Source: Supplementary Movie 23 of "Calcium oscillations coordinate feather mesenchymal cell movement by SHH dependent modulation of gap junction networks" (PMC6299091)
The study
The authors culture dorsal skin from chicken embryos, image calcium and cell movement in the growing feather buds, and test how ion channels, gap junctions and signalling pathways relate to them.

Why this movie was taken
It belongs to a group of long recordings (Movies 22-27) of Hamburger & Hamilton stage 34 skin treated with blockers of voltage-gated calcium channels or gap junctions. From the order in the text this one is probably 50 µM Nifedipine (a voltage-gated calcium channel blocker), but its own legend was not available. Cells carry a virus encoding GCaMP6s (green, brighter when calcium rises) and mCherry (red, marks infected cells). Left: the fluorescence overlay; overlap looks yellow. Right: apparently the GCaMP6s/mCherry ratio in pseudocolor, dark blue being low. It appears to be one optical section through a bud; orientation is not labelled. Stacks of explants were taken every 6 min; the printed clock runs from 00:00:00 to 09:08:20 (read as h:min:s). Scale bar 50 µm.

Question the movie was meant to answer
Where and when does calcium change in the bud under this treatment, and how do the changes in different cells relate in time?

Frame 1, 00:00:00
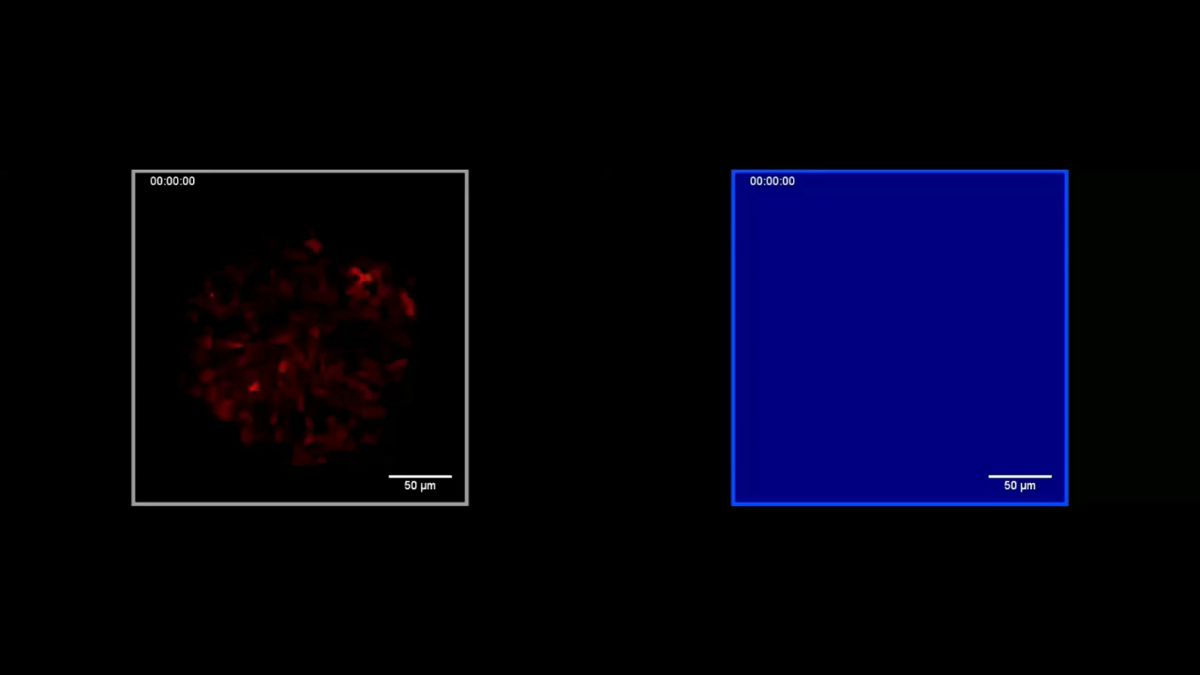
A feather bud is a core of loosely packed mesenchymal cells under an epithelial sheet, and as it elongates its mesenchyme has to move in a coordinated way. The original study links that movement to synchronized calcium oscillations: voltage-gated and store-operated channels let calcium into the cells, while connexin gap junctions, promoted by Sonic hedgehog signalling, couple neighbours into a network. The same group reports that signals are sporadic before elongation and become synchronized as it starts (PMC8214094), so stage matters as well as drug. Nifedipine, probably the drug here, blocks L-type voltage-gated channels. The recording asks which activity survives when that route is closed, and whether it is shared.

At the start, the bud is quiet. mCherry marks infected cells scattered through a rounded section about 190 µm across; many are spindle-shaped or branched, as expected of mesenchyme, though some at the margin could be epithelial. Their uneven brightness probably reflects how much virus each expresses, and unlabelled gaps may hold uninfected cells. GCaMP6s is almost undetectable, with at most a faint contribution in a few bright cells, and the ratio is uniformly low. One time point cannot separate drug block, an early stage or a pause between transients, and at about 8 min between samples on the printed clock brief ones would be missed.

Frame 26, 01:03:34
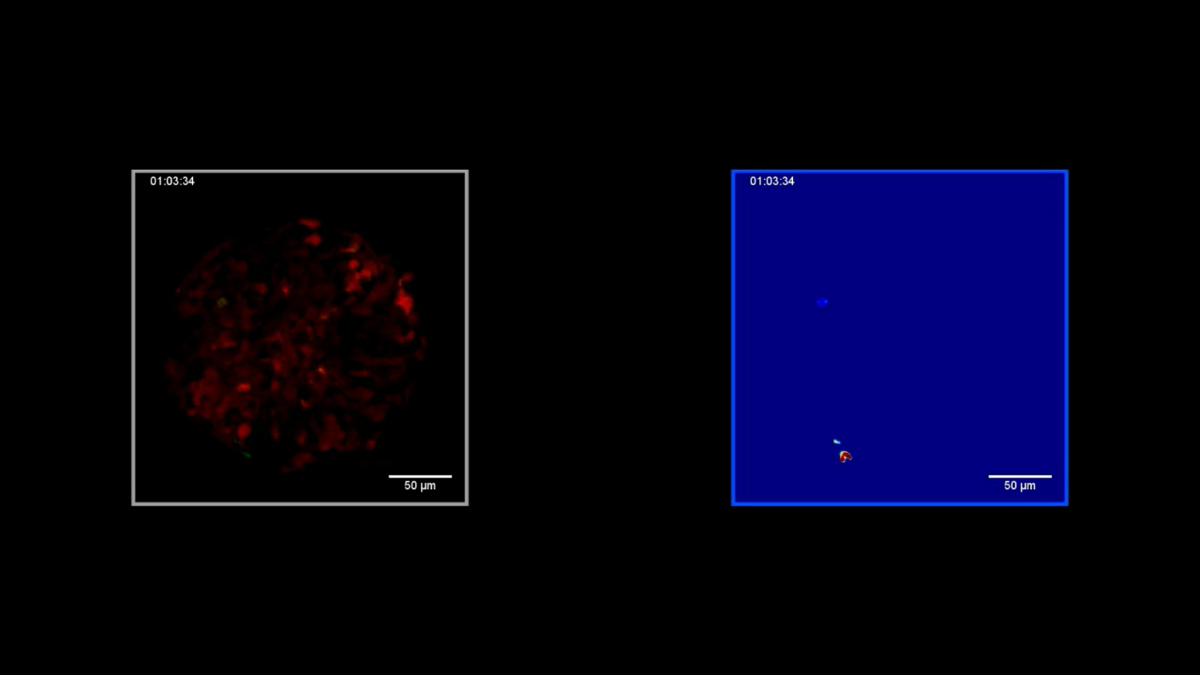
Calcium activity has begun, but only in a few isolated places, while the rest of the bud stays at baseline. A cell inside one flank shows weak GCaMP6s at 0:31 and 0:39, none at 0:47 and 0:55, and signal again at 1:03, possibly repeated transients from store release.

From about 0:40 a site at the bud's lower edge develops a high GCaMP6s/mCherry ratio, at the top of the scale by 0:47 and still there at 1:03. GCaMP6s is visible, so this looks like sustained elevation rather than a spike. Yet mCherry is almost absent, although both proteins come from one viral transcript, so the ratio exaggerates the rise, and a failing cell or autofluorescent debris is possible.

The two sites lie about 120 µm apart and differ in time course, and their neighbours stay low, so nothing suggests coupling. In a companion recording of the same layout (Supplementary Movie 22, treatment not confirmed), a central field of cells covering about 8,500 µm² has raised its ratio together by this time, against roughly 100 µm² here. The method can therefore reveal shared activity, and this bud lacks it, though the drug is not thereby proven responsible.

The section has widened to about 210 µm. A side view of what appears to be the same bud (Supplementary Movie 24) shows the dome rising, so growth through a fixed plane contributes.

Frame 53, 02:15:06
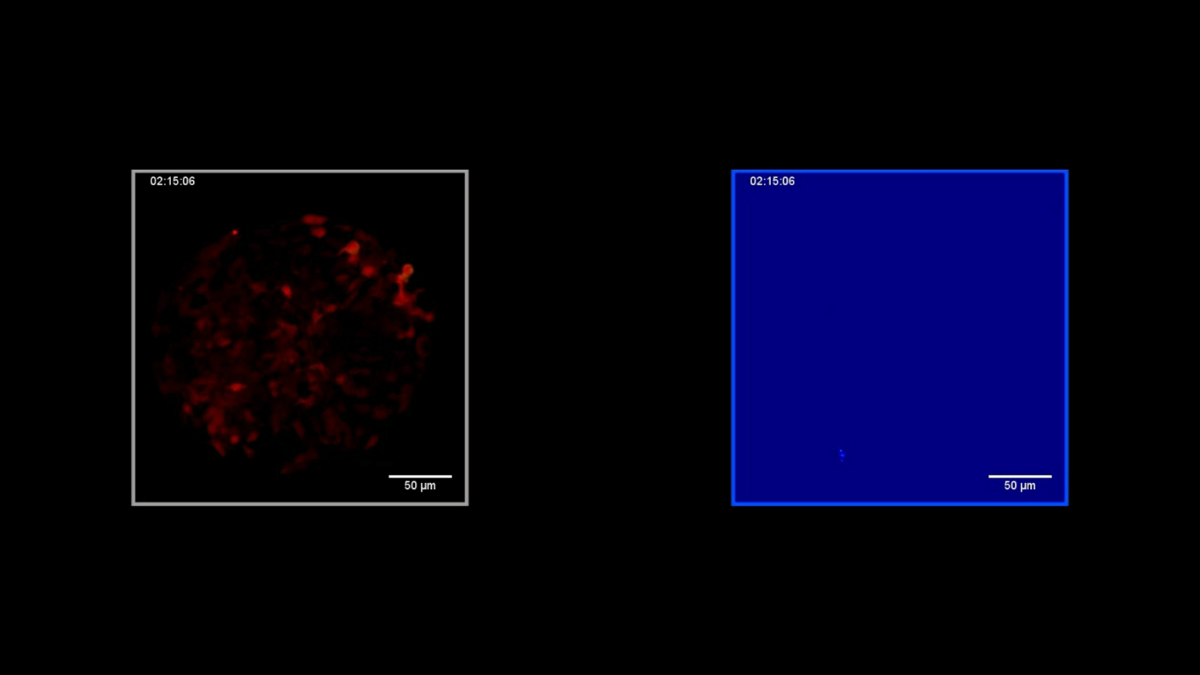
The bud's one sustained calcium signal subsides while no coordinated activity replaces it in this section. At the lower margin GCaMP6s weakens steadily from 1:11 and is indistinguishable from background by 1:43, so the visible elevation lasted about 50 min. The GCaMP6s/mCherry ratio lingers to about 2:07, but with both signals almost nil it no longer reports calcium. The cell may have restored calcium through its pumps; a dying cell losing its indicator, or one leaving the optical section, would look similar. The flank cell is silent by 1:11 and shows no further rise.

A few others show weak GCaMP6s: an elongated interior cell to about 1:43, another briefly at 1:59, and two strongly mCherry-labelled cells near the opposite margin. One of those was already faintly positive; its neighbour gains GCaMP6s between 1:27 and 1:43 and keeps it to 2:15. Their ratios stay near baseline, so any rise is small. These signals are scattered and staggered, which does not suggest network-wide coupling.

The section does not show everything. The side view of apparently the same bud has small groups of cells lighting above this plane at 1:35 and 1:51, each for a single sample, so local clusters may fire while the whole does not. Several bright cells barely shift, so net movement in the plane is slight.

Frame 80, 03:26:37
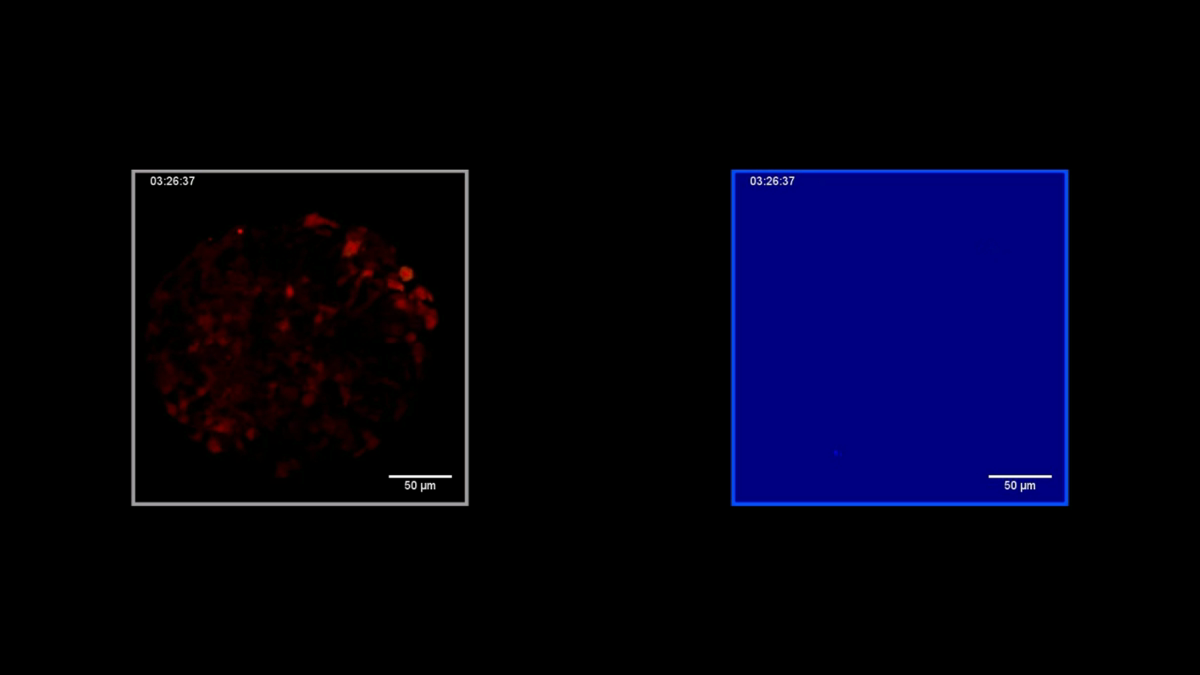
One cell gives a clear single-sample calcium rise while the rest of the bud stays quiet. At 2:38 a weakly mCherry-labelled cell about 10 µm across, on the margin opposite the earlier site, shows GCaMP6s and a strongly raised GCaMP6s/mCherry ratio. It is silent at 2:31 and 2:46, as expected of a transient shorter than 16 min, perhaps from store release. An interior cell about 80 µm away shows faint GCaMP6s in the same sample, but its ratio does not rise and cells between them stay dark, so one shared frame is weak evidence for coupling.

At the lower margin the ratio climbs again from 2:23 to 2:54 and is nearly gone by 3:02, but the site is now only a few micrometres wide and GCaMP6s there stays at background. Dividing two very weak signals at a cell edge can create false activity (PMC8418531), so this is not good evidence for a second calcium rise.

A strongly labelled cell near the opposite margin keeps faint GCaMP6s throughout while separating from its elongated neighbour and becoming round by 3:10. Its GCaMP6s changes little relative to mCherry, so rounding comes without an obvious calcium rise. It may be retracting, entering mitosis or stressed; neither division nor fragmentation is seen, and drift in depth could contribute.

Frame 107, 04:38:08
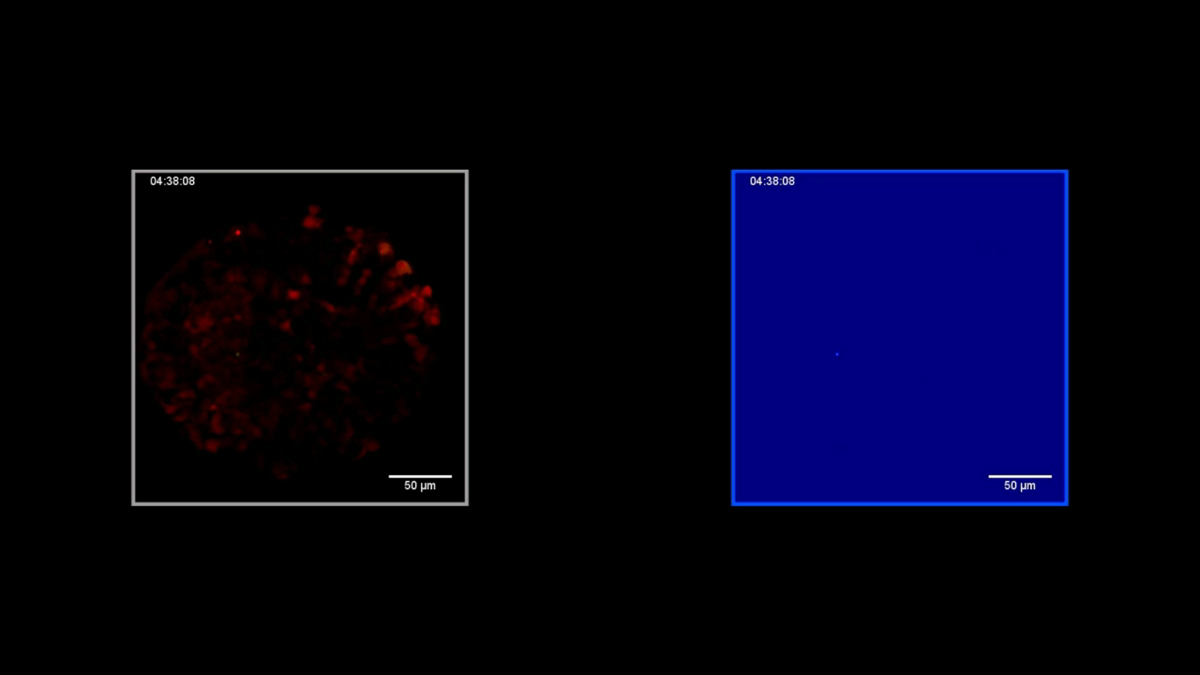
A tiny interior site becomes active late in this interval, while the rest of the bud stays near baseline. GCaMP6s appears there at 4:30 and strengthens slightly at 4:38, on a point a few micrometres wide that also carries mCherry, so calcium probably did rise in a small process or cell fragment. Cells around it do not respond, which argues against spread through gap junctions.

At the lower margin, about 75 µm away, the GCaMP6s/mCherry ratio rises irregularly from 3:34, is high from 3:58 to 4:14 and is gone by 4:30. GCaMP6s never emerges from background and mCherry is almost nil, so this third ratio episode, like the second, more likely reflects division of two weak signals than store release and refilling.

Near the opposite margin, the rounded cell becomes two-lobed by 3:34, one lobe richer in GCaMP6s. It could be two overlapping cells, or division, but no daughters separate. A round neighbour gains faint GCaMP6s at 4:22 and still has it at 4:38. Its mCherry strengthens over the same samples, so it is probably also moving into the section. Both cells' ratios stay low, so this is weak evidence for a local rise, and not for coupling.

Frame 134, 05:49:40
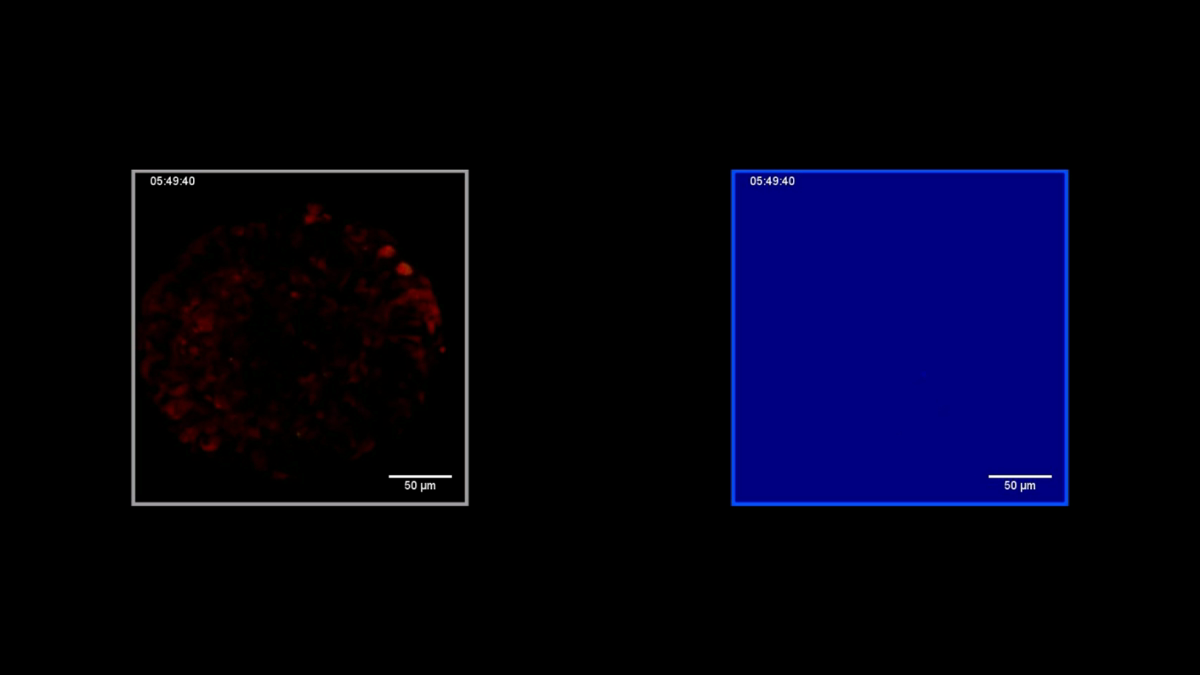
Calcium activity stays sparse and appears at one isolated site after another. The interior point was no single-frame flicker: its GCaMP6s/mCherry ratio peaks at 4:46, remains raised at 5:02 and is gone by 5:10. At only a few micrometres across and fixed in place, it fits a small process or cell fragment holding calcium better than a whole-cell response.

A second small site, beside an mCherry-labelled cell toward the lower margin, shows weak GCaMP6s at 5:02, 5:26–5:34 and 5:50, possibly repeated transients in that cell's process, though its ratio barely moves. At 5:34 an elongated structure about 10 µm long, probably part of a mesenchymal cell, rises about 95 µm from the first point. It is quiet at 5:26 and 5:50, as expected of a transient, perhaps from store release. The delays and the unresponsive cells between argue against coupling.

The two-lobed marginal cell becomes compact by 5:26 without yielding daughters, which weakens the case for division; its GCaMP6s stays faint and still lies to one side. Its neighbour's signal weakens by 5:18.

Interior cells lose most of their mCherry while cells nearer the rim lose only about a third, so bleaching alone cannot explain it. The side view shows the dome still rising, so this section now lies deeper in the bud, and weak central activity could be missed.

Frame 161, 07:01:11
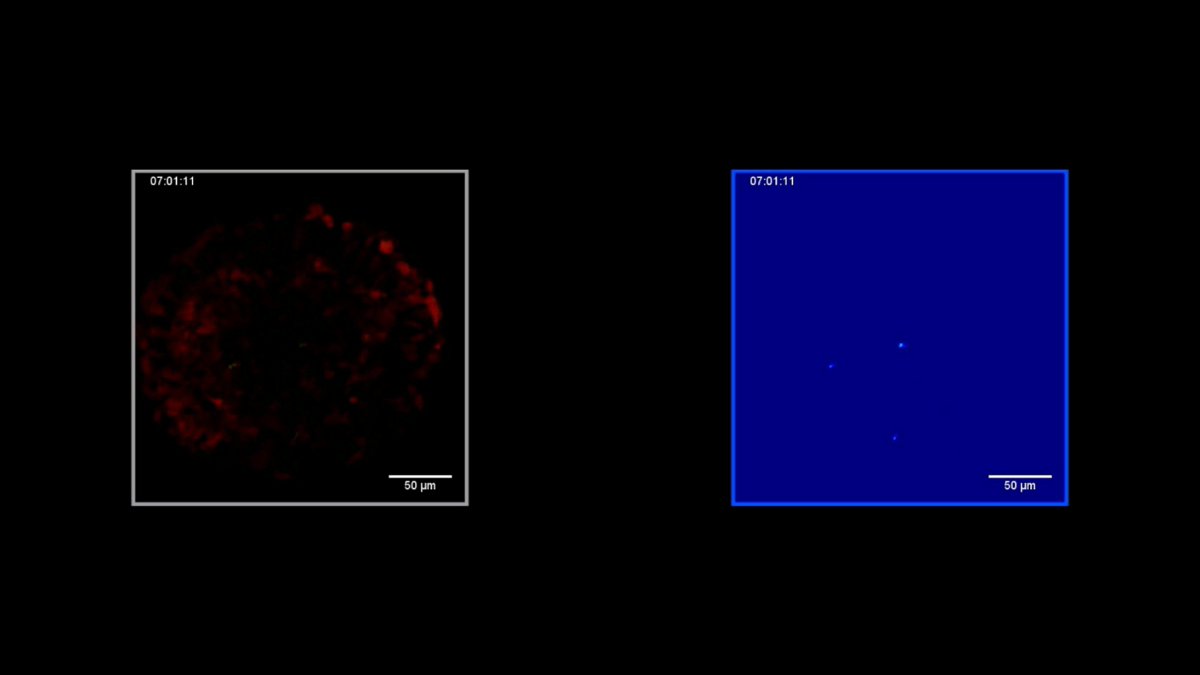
After a quiet stretch to about 6:21, several interior sites raise calcium with overlapping timing, the nearest this section has come to shared activity. A central focus has a high GCaMP6s/mCherry ratio from 6:29. At 6:37 a thin structure toward the lower margin and a second small site rise weakly; by 6:45 that second site is silent, the thin structure is stronger, and a focus about 60 µm from the central one has joined. Three remain at 7:01.

Two of these sites are not new. The focus that joins at 6:45 lies on small mCherry-labelled points within about 8 µm of the interior point active from 4:30 to 5:02, and the thin structure adjoins the cell that flickered from 5:02 to 5:50. Repeated activation of particular processes, perhaps by store release and refilling, therefore fits. The sites lie about 60–80 µm apart with unresponsive cells between, and start differently, so a gap-junction wave is unlikely, although unlabelled cells could carry one unseen. All three show matching GCaMP6s, so the ratio is not merely inflated by weak mCherry.

In the side view of apparently the same bud, an elongated cell about 20 µm above the central focus is brightly active from 6:29 onward. The focus may be its lower process, so small sites here need not mean calcium is confined to small compartments.

The compact marginal cell loses most of its GCaMP6s and dims in mCherry by 7:01, so it is probably leaving the section.

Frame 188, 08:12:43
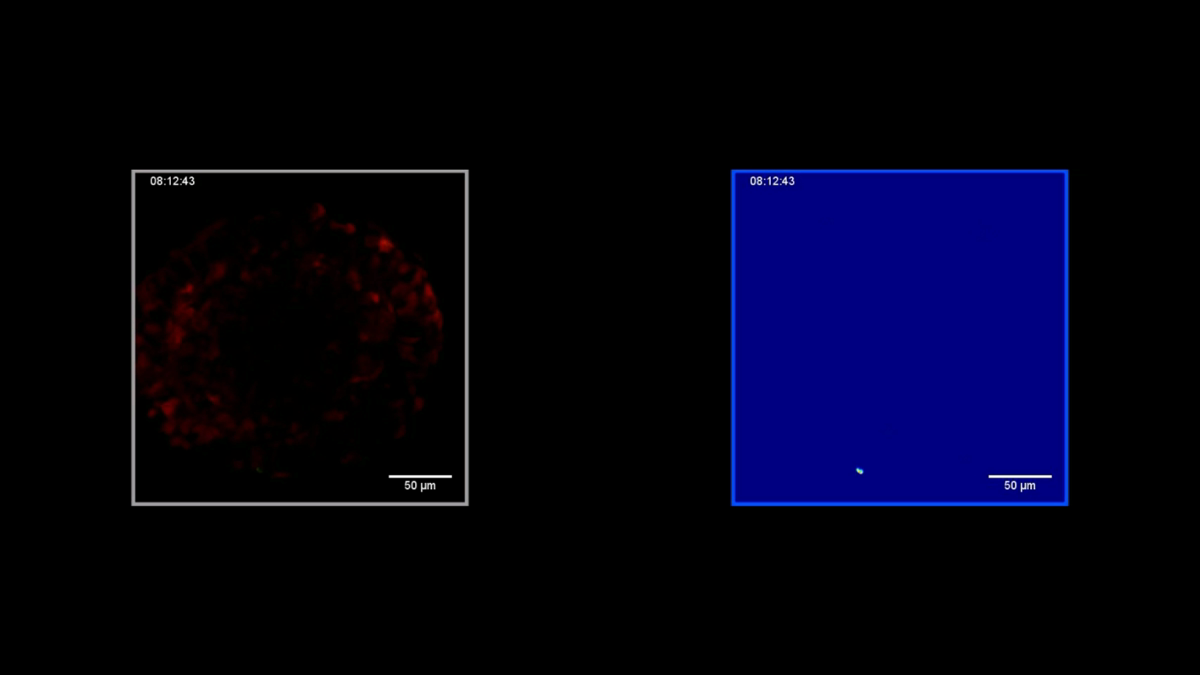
Calcium activity moves from the interior to the bud's edge, mostly one small site at a time. The central focus stays high to 7:17 and is gone by 7:25, while its neighbour fades through 7:33. The site toward the lower margin is nearly silent at 7:09 but returns weakly, most clearly at 7:49. These unmatched endings and the separate return weaken the case for shared activity at 7:01.

At the margin, one tiny site has a high GCaMP6s/mCherry ratio from 7:33 to 7:49, but GCaMP6s itself is visible only at 7:33, so the later ratio is doubtful. As it fades at 7:56, a focus appears about 125 µm away, beside a strongly mCherry-labelled cell, and a weaker speck shows GCaMP6s on another part of the margin nearly 180 µm from that. The first is gone by 8:04 and the second almost gone. At 8:12 another focus appears on the far margin, over 200 µm from the first. The cells between stay low, so the sequence fits independent release or entry, perhaps in epithelial or stressed cells, better than a travelling wave.

The foci at 7:56 and 8:12 show GCaMP6s where mCherry is weak, so calcium probably rose but the ratio may exaggerate it. Labelled cells persist mainly around a dark centre, where activity could be missed.

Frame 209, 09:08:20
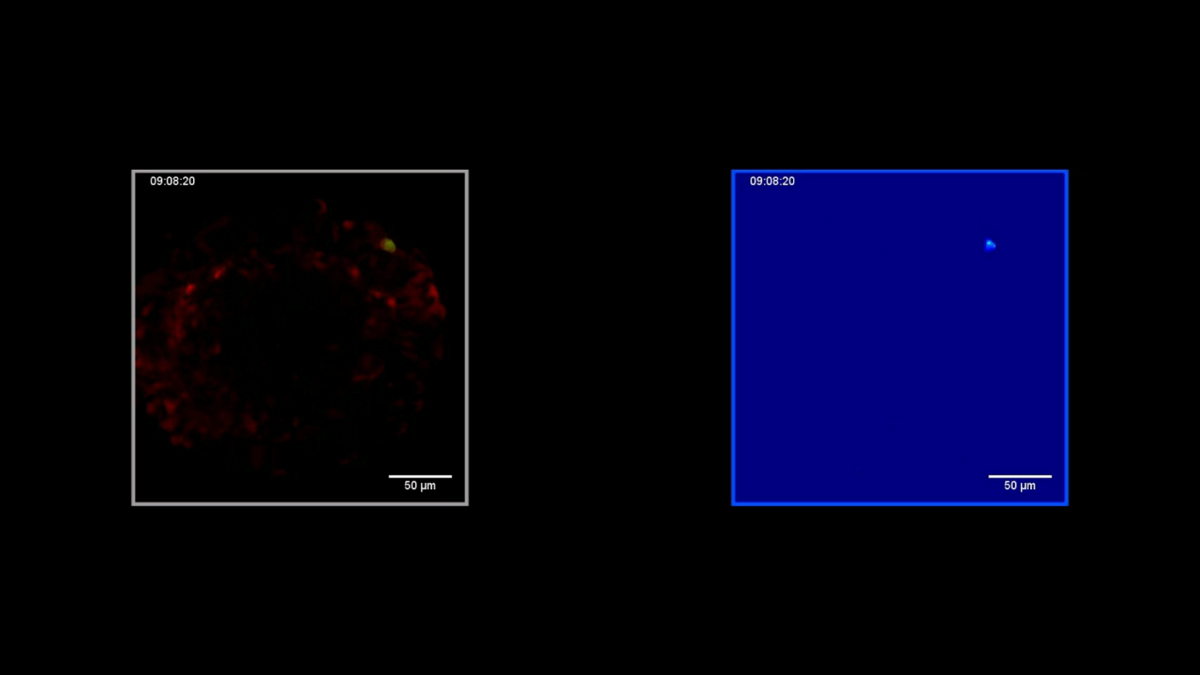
One marginal cell ends the recording with the strongest whole-cell calcium rise in this section, while its labelled neighbours stay at baseline. This strongly mCherry-labelled cell, about 10 µm across, shows no obvious GCaMP6s at 9:00 and is bright at 9:08 with a raised ratio, so the rise took under 8 min. It is the round cell that carried faint GCaMP6s from 4:22, and it has been compact since then, so no new rounding precedes the rise. Its mCherry is strong, so weak mCherry cannot explain the signal, and the indicator still works here. Store release, spared channels or overload in a stressed cell could produce it. In the side view of apparently the same bud, a second cell above this plane lights in the same sample, so the rise may not be solitary. The movie ends before recovery or death could be seen.

Earlier, a tiny interior site is active only at 8:20, the site toward the lower margin flickers faintly from 8:28 to 9:00, and a small cluster near the flank has a high ratio only at 8:52, where both signals are weak. Over nine hours, calcium rises are thus sparse and mostly unsynchronized: the active area never much exceeds 100 µm², against more than 12,000 µm² in the companion recording with a coordinated central field. That is consistent with weak coupling or blocked entry, but a bud not yet at the synchronizing stage would look similar (PMC8214094).

